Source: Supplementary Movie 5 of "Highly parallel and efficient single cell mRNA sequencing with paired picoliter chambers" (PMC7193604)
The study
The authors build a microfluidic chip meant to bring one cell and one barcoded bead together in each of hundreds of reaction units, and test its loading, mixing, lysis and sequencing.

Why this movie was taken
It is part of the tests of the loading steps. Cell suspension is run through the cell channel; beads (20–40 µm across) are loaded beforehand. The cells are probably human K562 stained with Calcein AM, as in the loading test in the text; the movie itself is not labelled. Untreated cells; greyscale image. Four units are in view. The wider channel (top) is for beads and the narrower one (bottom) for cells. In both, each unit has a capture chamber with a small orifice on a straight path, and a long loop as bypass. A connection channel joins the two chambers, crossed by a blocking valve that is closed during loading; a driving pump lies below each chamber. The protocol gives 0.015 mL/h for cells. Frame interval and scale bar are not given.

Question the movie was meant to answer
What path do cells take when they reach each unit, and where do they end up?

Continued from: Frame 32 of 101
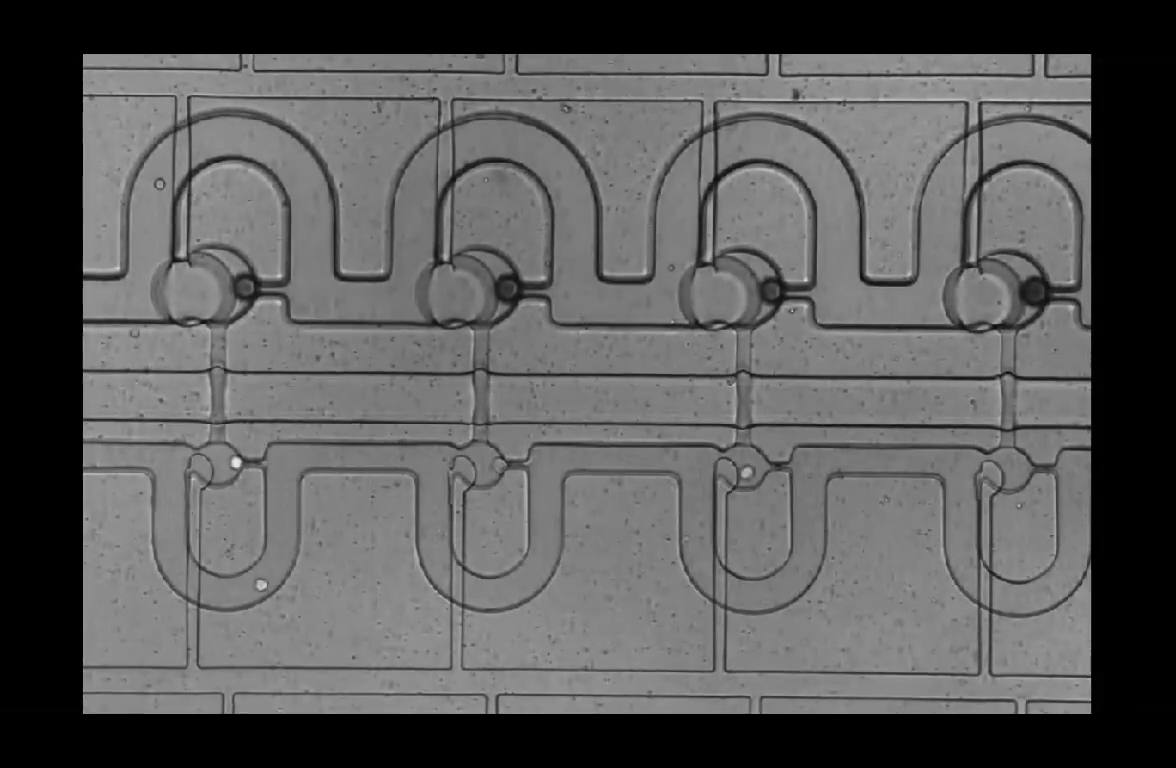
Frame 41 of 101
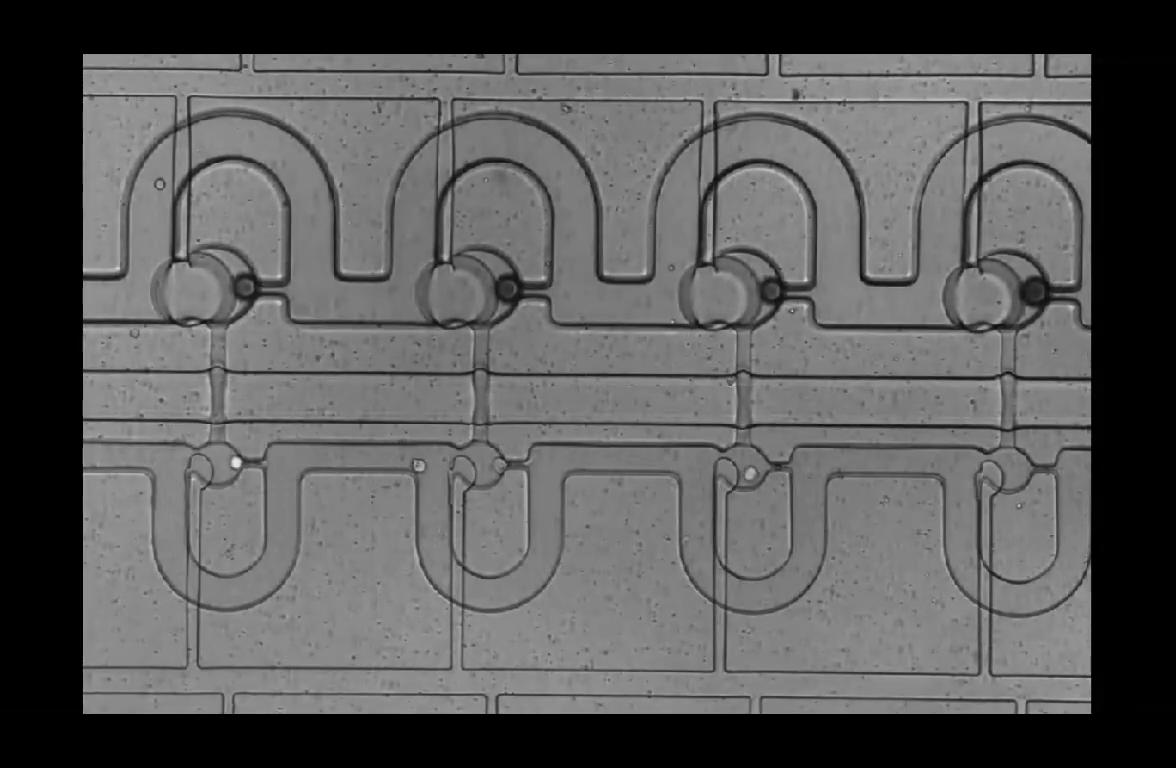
The third cell has almost stopped inside its chamber, although flow is still on: the newcomer has meanwhile left the first loop and travelled the straight channel to the mouth of the second. The third cell shifted only slightly toward the orifice, which it has not reached, and it stays round. Paused flow or repeated frames cannot explain this, because the newcomer kept moving while the third cell barely did. The third cell probably sits in slow fluid off the direct line to the orifice, or drags on the chamber wall or floor. Either way, entering the chamber and plugging the orifice are separate steps, and I cannot tell whether this unit would already divert another cell.

The newcomer has now completed one full bypass. Both seated bodies still hold, so if the faint one keeps the second orifice obstructed, the newcomer should turn down the second loop as the earlier cell did.

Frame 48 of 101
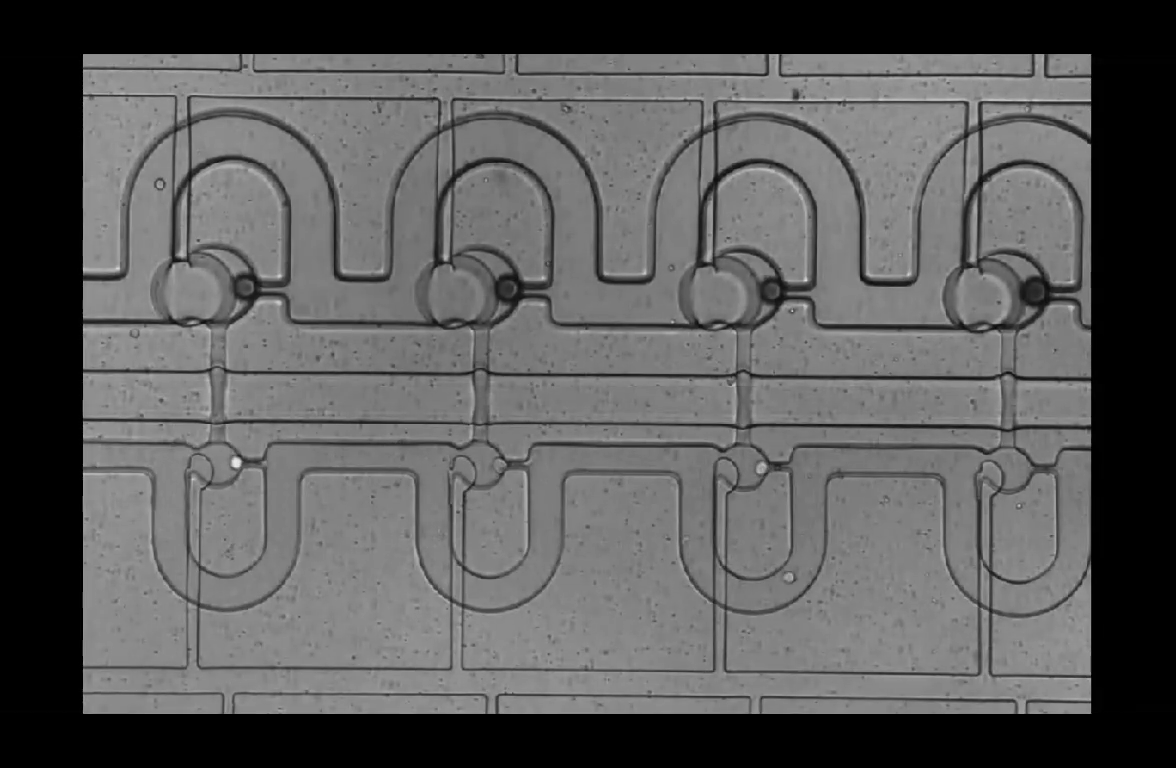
The third cell has now finished its capture. It lingered near the chamber's side wall for almost the whole interval, creeping a fraction of its diameter, then moved to the mouth of the orifice in the last step and sits there, still round. Fluid converges and speeds up toward the constriction, so the cell probably crept through the slow edge of the chamber until this faster stream caught it. That final shift makes firm adhesion to the wall unlikely.

The newcomer turned down the second loop as predicted, was near the top of its exit arm midway, and is apparently now rounding the bend of the third loop. It has therefore been diverted at three units in a row, with no second cell added to any trap. It passed the third unit's entrance in the same step in which the third cell seated, so I cannot tell whether that cell sealed its orifice before the newcomer arrived, or whether its presence in the chamber was already enough.

The other two seated bodies hold. The empty fourth unit should draw the newcomer in.

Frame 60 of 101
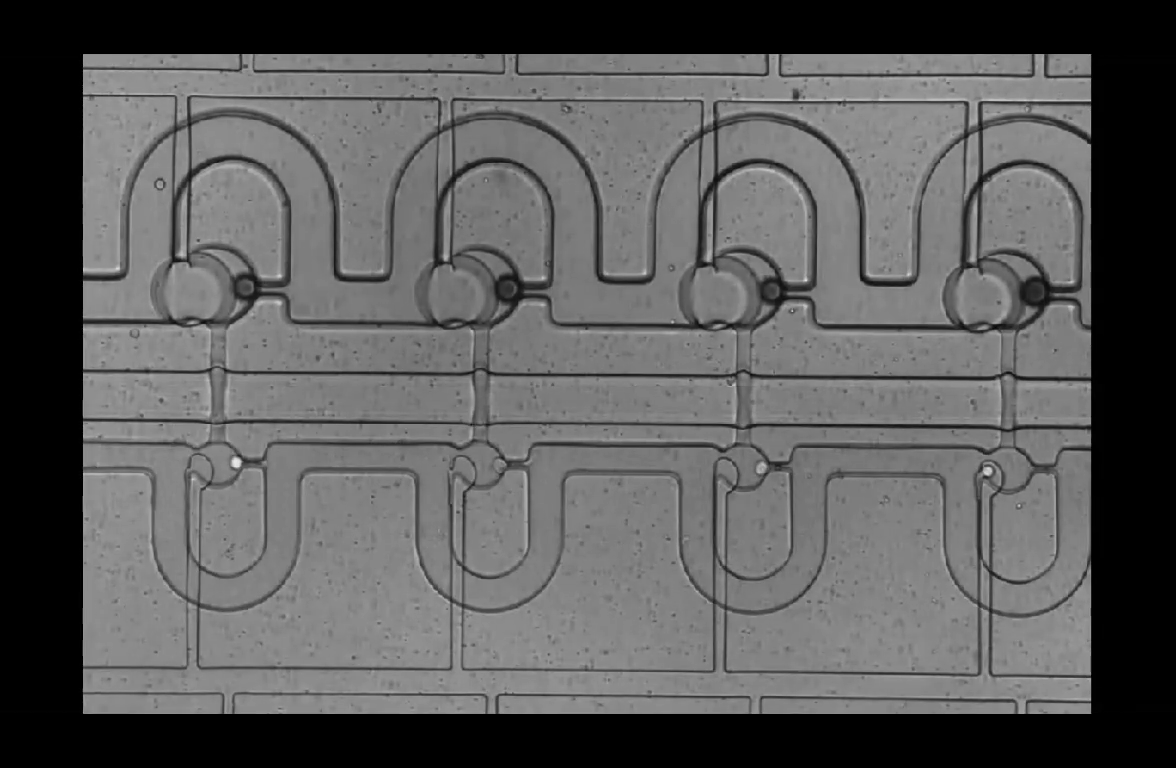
The fourth unit, the last empty one in view, has drawn the newcomer in, repeating the third unit's result. The cell finished the third loop, ran along the straight channel and crossed the fourth loop's mouth into the chamber, after being diverted at three occupied units. A second bright cell making the same switch suggests that trap occupancy, not a property of the individual cell, sets the path.

Capture is incomplete: the cell sits just inside the chamber, beside the wall dividing it from the loop and over the pump outline, well short of the orifice. The third cell lingered more than one diameter deeper in its chamber, past the pump outline, so this is not the same resting place, and the stop is too short to separate from the movie's stepwise motion. The cell looked pale at the entrance and bright inside, again more likely height or focus than a change in dye.

The three seated bodies hold, and no new cell has entered to challenge them.

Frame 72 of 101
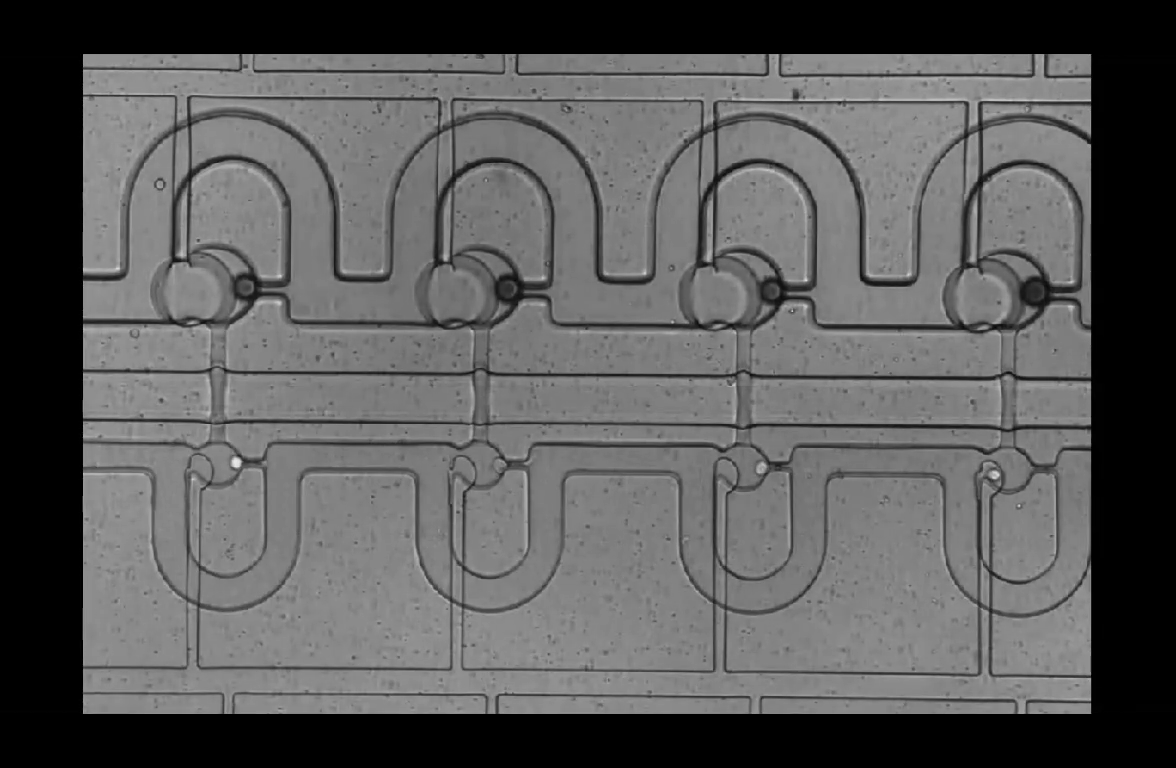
The fourth cell is creeping through its chamber without yet completing capture. Over the interval it advanced only about half its own diameter toward the orifice, staying round and close to the wall dividing the chamber from the loop. This slow drift over several steps separates its delay from the movie's stepwise motion, which I could not do before, and argues against firm adhesion. The third cell was delayed deeper in its chamber, clear of the pump, so slow edge flow or dragging on the wall or floor could explain both delays. A slight recess where the pump underlies the chamber could add to the hold here, though that is a guess and would not explain the third cell.

No travelling cell is visible to show independently that flow is unchanged, so weaker flow could also contribute. The three seated bodies keep their places without visible deformation. If the third cell is a guide, the fourth should speed up once it meets the fluid converging on the orifice.

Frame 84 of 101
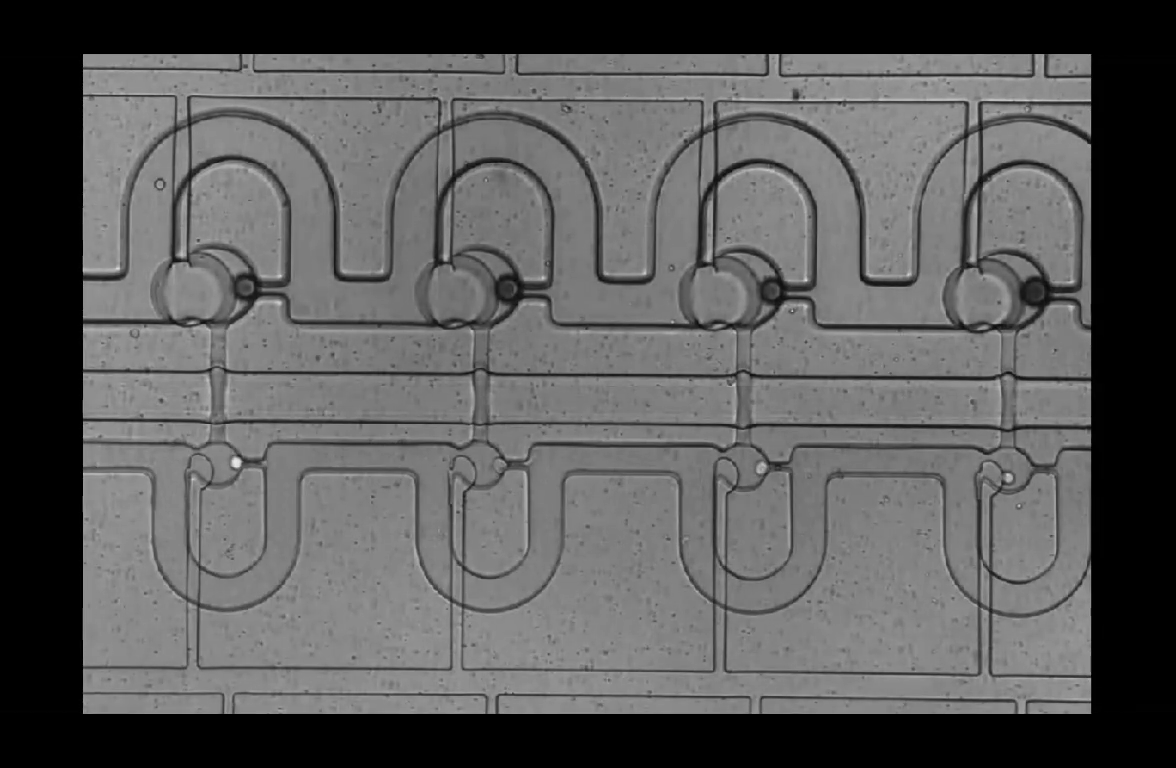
The fourth cell has moved out of its slow spot but is still not captured. It barely moved for about two thirds of the interval, then advanced roughly three quarters of a cell diameter and left the pump outline. It now lies near the chamber's side wall, roughly two diameters short of the orifice, about where the third cell also lingered. Because it moved with no other cell arriving to push it, fluid is probably still passing through the open orifice, and firm adhesion becomes less likely.

The hold and release at the pump's edge give modest support to my guess that a slight recess or lip there delays cells. The cell also dimmed as it came off the outline and then partly recovered, as it might if it changed height. Slow flow along the wall, with the cell drifting into faster fluid, would look much the same. The cell then hardly moved again, so the rapid final run to the orifice that I expected has not happened yet.

The other three seated bodies hold their orifices, still round, and no travelling cell is visible to test them.

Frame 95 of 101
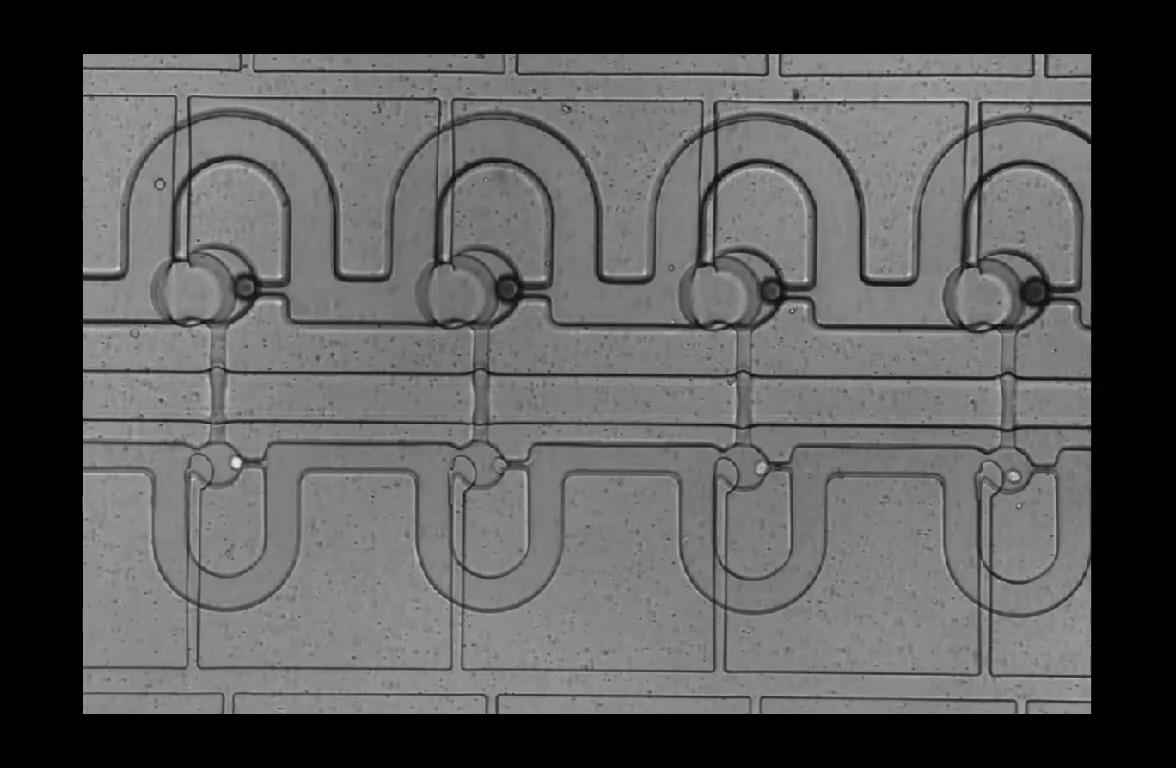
The fourth cell is still creeping toward its orifice and has not plugged it. It advanced about half its diameter in small steps over the interval and remains more than one diameter short, near the chamber's side wall. Since this slow progress continues beyond the pump outline, a recess or lip at the pump's edge cannot be the whole cause of the delay. Slow fluid along the wall or floor, or drag against either, accounts for it better.

The cell's centre has brightened slightly and its dark rim now shows all round, while the bright seated cells look the same. A general focus shift is therefore unlikely; the cell has probably rolled or changed height, which fits loose contact better than firm adhesion. Nothing suggests that it is losing dye.

The other three bodies hold their orifices without visible deformation, and no travelling cell is visible to test whether the fourth unit already diverts flow.

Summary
Each unit sorts cells passively by flow. An open orifice draws a suspended cell into the chamber; a seated cell should raise the resistance of that path, leaving the loop to carry later arrivals, as reported for a similar K562 trap [PMC9416254]. At frame 1 one cell already plugged the first unit and all four bead chambers were loaded. A pale body travelled onward (frame 11), entered the second chamber by frame 18 and reached its orifice by frame 21. A brighter cell bypassed the first unit (frames 11–24) and the second (by frame 28), entered the third chamber by frame 32 and reached its orifice at frame 48. The next cell bypassed three units (frames 28–54) and entered the fourth chamber by frame 58. It crept on and at the last frame, 101, was still about half a diameter short of the equivalent of the third cell's seat. No seated cell visibly escaped or deformed, and no chamber gained a second cell. Each image is repeated for three or four frames and the frame interval is unknown, so real speeds cannot be given.

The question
A cell reaching an occupied unit takes the loop; one reaching an empty unit enters the chamber and ends at or near its orifice. The movie answers the path question clearly for these few cells: two cells made five bypasses between them (frames 11–54), and each then entered the first empty chamber it met (frames 32 and 58). The pale body's entry into the empty second chamber (frames 14–21) is a fainter third case. Where cells end up is answered partly. Cells sit at three orifices by frame 48, but the fourth is close to its orifice and not seated at frame 101. The first cell's capture was not seen, the third cell seated in the same step in which the next cell passed it, and no cell tested the fourth unit after it filled. Four units cannot give a capture rate.

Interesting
1. The pale body was trapped and apparently diverted later cells, so trapping may not distinguish healthy from damaged cells, which would give poor mRNA. That it is damaged is a low-confidence guess, since contrast also varied with height or focus. Calcein with propidium iodide, matched to each unit's mRNA yield, would test it.

2. The third cell took from about frame 31 to 48 to cross its chamber, and the fourth had not finished from frame 58 to 101, while the pale body crossed its chamber quickly. Travelling cells kept moving during the third cell's delay, so flow was on then. Slow edge fluid or weak wall or floor contact is likely (moderate confidence); firm adhesion is unlikely because both moved on. A pump-edge recess could add to the fourth cell's delay only, as the third lingered beyond the pump. Tracer particles, cell-sized inert beads and a non-stick coating would separate these.

3. The bright seated cells stayed round throughout, so their cortex and nucleus may resist the trapping pressure. Confidence is low to moderate: pressure is unknown and small protrusions would be unresolved. Raising pressure stepwise under high magnification, with and without actin disruption by latrunculin, would show when cells squeeze through.

